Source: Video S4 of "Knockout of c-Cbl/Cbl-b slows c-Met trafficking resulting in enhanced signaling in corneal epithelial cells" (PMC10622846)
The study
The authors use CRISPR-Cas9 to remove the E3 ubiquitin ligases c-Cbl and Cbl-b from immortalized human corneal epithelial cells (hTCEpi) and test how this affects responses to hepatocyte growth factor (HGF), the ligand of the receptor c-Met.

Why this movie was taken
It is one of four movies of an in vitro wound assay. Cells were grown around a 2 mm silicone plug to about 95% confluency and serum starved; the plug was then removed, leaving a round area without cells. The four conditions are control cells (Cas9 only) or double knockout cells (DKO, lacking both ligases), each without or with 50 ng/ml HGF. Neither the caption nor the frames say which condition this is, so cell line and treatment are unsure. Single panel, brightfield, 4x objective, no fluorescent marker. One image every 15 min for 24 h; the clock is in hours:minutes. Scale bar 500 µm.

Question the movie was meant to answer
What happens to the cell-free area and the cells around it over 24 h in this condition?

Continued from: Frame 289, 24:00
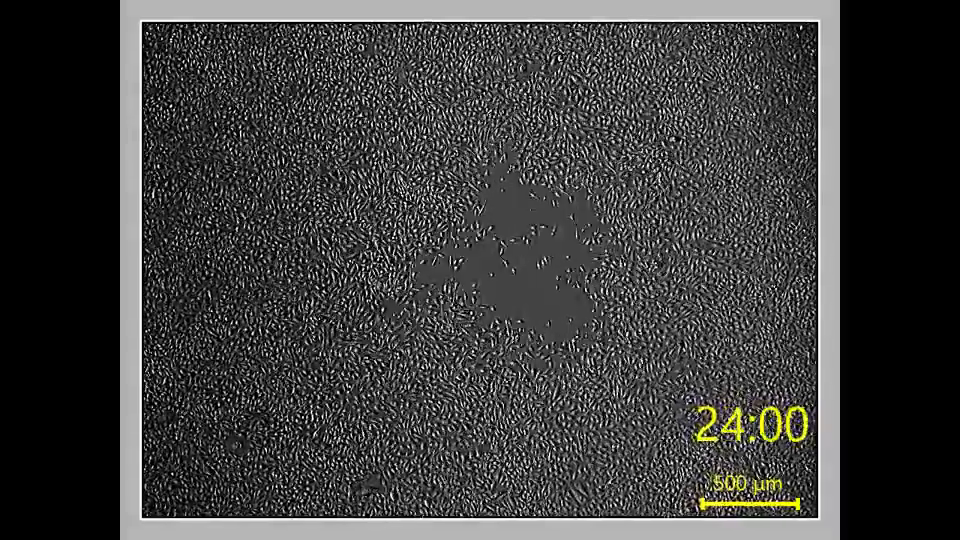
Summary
Corneal epithelial cells close this gap by crawling, as scattered individuals ahead of a loosely cohesive sheet that flows in behind them. In epithelia generally, actin-driven protrusion supplies traction while junctions couple followers; HGF-c-Met signaling can raise motility and loosen junctions, and the Cbl ligases limit that signal.

From 0:00 to about 3:30 the edge barely moved, while cells behind it filled small gaps and two cells stranded on the bare substrate probably divided. From 3:30-3:45 single cells left the rim, and by 8:15 they were leaving around the whole margin, with about three quarters of the area still sparse. Free cells crawled at about 90-105 µm/h until about 19 h, then somewhat slower. Nearly all moved inward at first, but by 19-22 h barely more than half did. The packed front advanced at a fairly steady mean of about 30-40 µm/h from about 6 h, rising slightly after 22 h. Inward flow of packed cells began near the rim and spread back to the edges of the field. By 24:00 about a tenth of the area remained bare. Protrusions, junctions and signaling were not visible, so their roles are inferred.

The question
The movie answers clearly what happens to the gap and the cells around it in this condition. The cell-free area falls from about 2.1 mm across (0:00) to an irregular remnant mostly 0.6-0.9 mm across (24:00), so closure is extensive but incomplete; half is closed at about 12:45. Edge cells pause (3:00), scatter inward (5:15, 8:15, 12:00), and are followed and overtaken by a sheet that moves as a body.

It does not show whether HGF or loss of c-Cbl and Cbl-b causes this. The three companion movies show scattering too, so scattering is no sign of treatment. This one starts latest and closes least: two companions are closed by about 10 and 15 h, and the third is nearly closed at 24 h. A review reports that losing both ligases prolongs HGF-driven c-Met signaling and speeds in vitro wound healing about twofold (PMC10706396). This movie is therefore probably an untreated dish, but that is a guess.

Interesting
1. Pioneer cells lose their inward bias sooner than their speed, and their loose cluster (20:15-21:45) disperses by 24:00. They may be pushed inward only while crowded from behind, then perform a persistent random walk with transient adhesion. Part of the loss is geometric, since cells that cross the middle must then move outward. I am fairly sure of the paths, less of the mechanism. E-cadherin imaging and a c-Met inhibitor would test it.

2. The sheet keeps flowing although it sheds cells. The flow is about 10 µm/h near the rim at 4-5 h and 20-35 µm/h later, and cells 300-400 µm back rise from about 3 to over 20 µm/h by 24 h. Followers may be pulled by the rim or crawl actively under the lower ones in front. The flow is fairly certain, its cause is not. Traction maps and Erk reporters would help.

3. Cells cover roughly 3 mm² of new substrate, yet bright-body counts far behind the rim change by less than about 10% between 8 and 24 h. Cells at the edges of the field shift inward by up to 190 µm, so inflow from outside probably supplies about half of the new cover. Spreading and division could give the rest; after the first few hours no clear division was found among isolated pioneers, while divisions inside the sheet cannot be seen. I have moderate confidence. Nuclear counts, EdU labelling and blocking division with mitomycin C would separate these.

